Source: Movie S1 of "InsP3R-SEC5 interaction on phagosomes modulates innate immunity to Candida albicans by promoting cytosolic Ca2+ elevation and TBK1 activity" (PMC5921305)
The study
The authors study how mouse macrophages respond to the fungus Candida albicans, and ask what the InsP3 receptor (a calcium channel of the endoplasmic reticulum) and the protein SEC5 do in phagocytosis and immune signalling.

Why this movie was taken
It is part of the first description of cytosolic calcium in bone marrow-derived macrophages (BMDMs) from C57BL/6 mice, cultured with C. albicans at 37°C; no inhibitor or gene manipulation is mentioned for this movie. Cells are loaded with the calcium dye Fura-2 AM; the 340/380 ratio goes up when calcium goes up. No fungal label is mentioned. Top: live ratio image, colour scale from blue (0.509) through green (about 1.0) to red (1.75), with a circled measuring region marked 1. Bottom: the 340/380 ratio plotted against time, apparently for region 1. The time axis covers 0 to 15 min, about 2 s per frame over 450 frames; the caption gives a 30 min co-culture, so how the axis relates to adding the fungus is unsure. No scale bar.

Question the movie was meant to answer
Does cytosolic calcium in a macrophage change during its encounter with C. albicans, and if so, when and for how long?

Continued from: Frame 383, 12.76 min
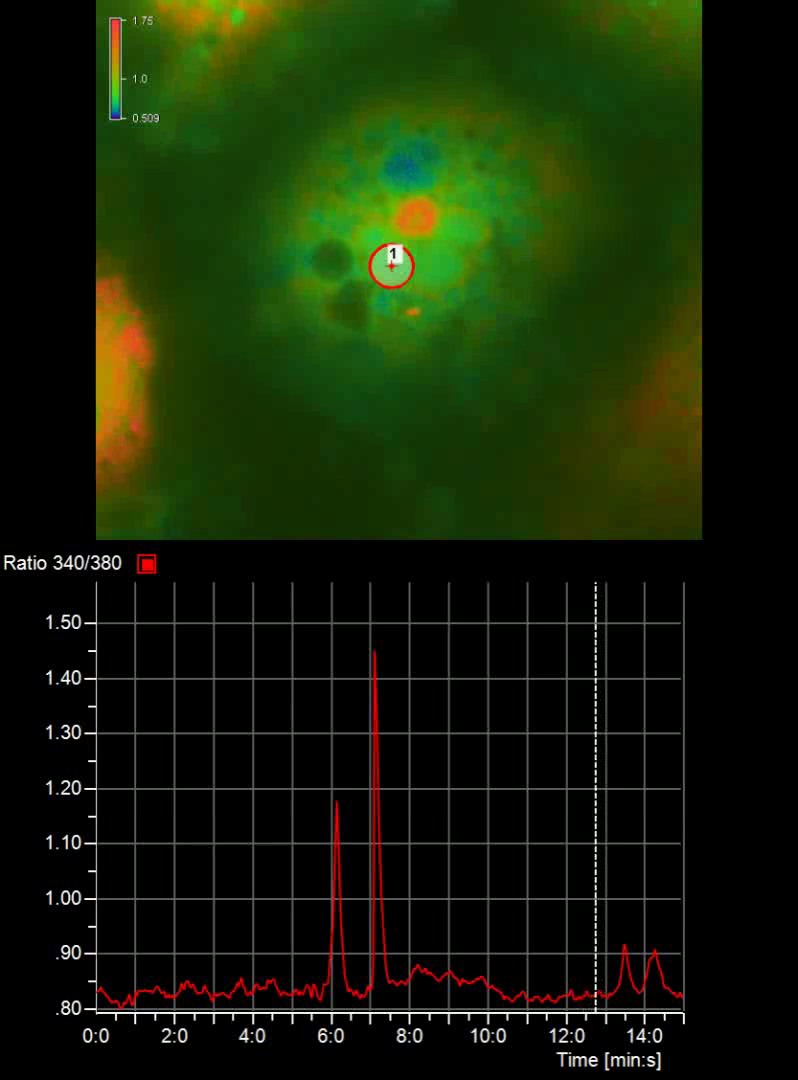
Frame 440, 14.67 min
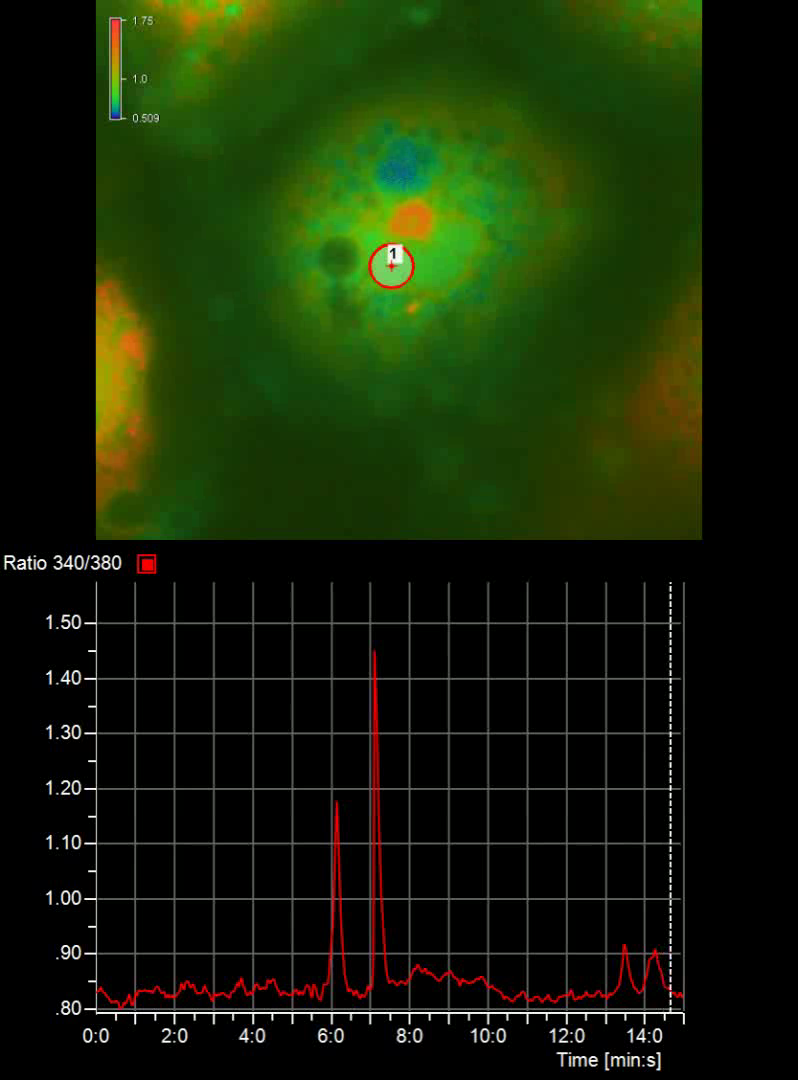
The central macrophage produces a second, much weaker pair of calcium rises, then returns to rest. Region 1 goes from about 0.82 to 0.92 near 13.5 min, recovers, climbs more slowly to about 0.91 near 14.2 min and is back near 0.83 now. They are about 45 s apart, against 60 s for the first pair, and gain only about 15% of the height of the large spike. The probable nucleus, outer cytoplasm and region below the nucleus rise together with region 1, so these are faint cell-wide events rather than local puffs. Less InsP3 or partly empty stores could explain their size.

The second dye-poor space rounds up by about 13.1-13.4 min, then shrinks and fades from about 14.0 min until barely visible, through fluid loss, fusion or movement out of focus. The first vacuole persists, slightly nearer the nucleus, so the two differ in fate; a retained solid cargo remains possible.

The neighbour's ratio sinks further, to about 1.2, while a rounded dye-poor space sharpens in a thin lobe at its margin, so it is probably remodelling and taking up material too. Within this window, the central cell's calcium comes as two bursts of brief transients on a resting baseline, with their link to Candida contact unproven.

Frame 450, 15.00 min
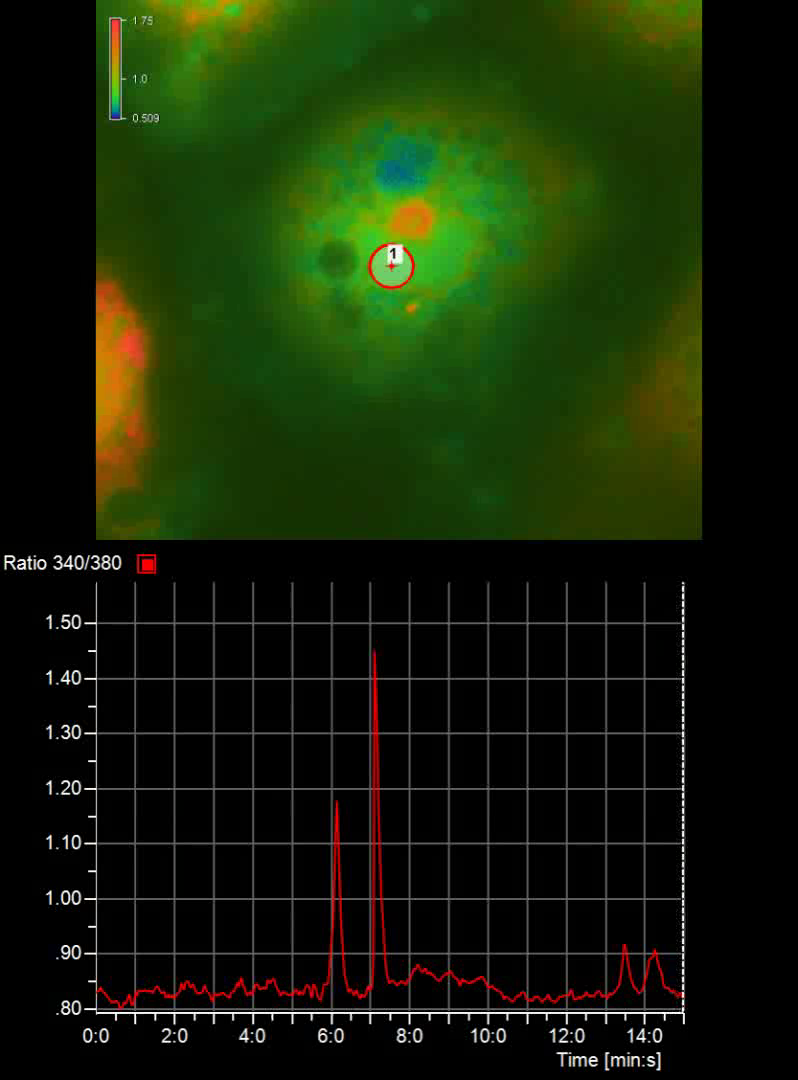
The neighbour raises its calcium again while the central macrophage remains at rest. The neighbour's Fura-2 ratio climbs from about 1.17, its lowest level so far, to nearly 1.4 from about 14.75 min and stays up to the end. This resembles its earlier transients and shows that its calcium is dynamic: fresh release or entry adds to a raised level that it had been clearing. Only its edge is in view, so we cannot tell whether this is a spike or a longer rise.

The farther macrophage past the low-ratio patch also spikes near 14.8 min, but the central cell lies between the two, holds about 0.83 and does not follow. There is therefore no sign of calcium spreading through it, by gap junctions or released ATP, on this timescale.

The central cell's round vacuole persists beside the probable nucleus. It is perhaps an eighth narrower than when it first rounded up, which could be slow fluid loss or a small focus change, and it does not fuse.

The central cell's record thus ends with brief transients, not a plateau; whether Candida triggered them remains unshown.

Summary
A macrophage keeps cytosolic calcium low with pumps; in other work, fungal β-glucan can drive PLCγ2 to make InsP3, which opens ER channels. Here the central macrophage rests at a Fura-2 ratio of about 0.80-0.86 until nearly 6 min. It remodels first: a lobe extends from about 3 min and rims dye-poor spaces by 4.7-5.7 min. Two spikes follow, to about 1.18 at 6.1 min (rising over about 12 s) and 1.45 at 7.1 min (rising within about 2 s). Each is cell-wide and clears within about 30 s, which fits regenerative release and fast pumping, though entry is not excluded. A low shoulder in region 1, about 0.86-0.88, fades by 10.5 min; the nucleus and most cytoplasm do not share it, so it is probably cytoplasm moving under the region. Meanwhile folds near 9 min give way to a round vacuole by 10.6-10.9 min, probably a macropinosome or phagosome. A second dye-poor space appears by 12.4 min and later fades. Weak cell-wide rises, to about 0.92 and 0.91, come at 13.5 and 14.2 min. Other macrophages in view spike repeatedly from the first minute, out of step. The rounded neighbour stays above the central cell's resting level but fluctuates, falls from about 1.6 to 1.2, and fires transients at 9.35 and 12.6 min.

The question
The movie answers this partly. Cytosolic calcium clearly changes in the central macrophage: two brief spikes at 6.1 and 7.1 min and two small rises at 13.5 and 14.2 min, with no plateau. The 7.12 min frame shows the spike through the cell, against rest at 5.71 min; the complete trace at 15.00 min shows all the timing. Unmeasured cells change too: one fires about 15 brief spikes in 15 min, another about a dozen. The link to Candida is not shown: no fungus is identifiable, contact is not seen, the time of addition is unknown and there is no fungus-free control, so spontaneous activity cannot be excluded.

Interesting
1. Membrane remodelling precedes both bursts, and the round vacuole forms without a concurrent spike, so uptake may not require a global rise. In zebrafish wound macrophages, engulfment also occurred largely without detectable transients [PMC13206805]. Whether uptake triggers calcium is a weaker guess, from one cell, because nearby cells spike throughout. Test: image labelled Candida, F-actin and calcium together, with BAPTA or cytochalasin D.

2. Cells in one field signal very differently: repeated spikes roughly every 35-130 s, a raised and fluctuating level, or two sparse pairs, the later pair rising only about 15% as much as the large spike. Differences in InsP3 production, store filling or fungal contact could explain this. The variety is clear here; the cause is a guess. Test: measure many cells with and without Candida, add a luminal ER sensor, and block InsP3 receptors or remove external calcium.

3. The probable nucleus rises with the cytoplasm at 7.12 min, so spikes may reach nuclear calcium-dependent regulators. Confidence is moderate, since cytoplasm above or below could contribute. Test: confocal imaging with nuclear- and cytosol-targeted indicators, plus an NFAT translocation reporter to ask whether such brief spikes suffice.

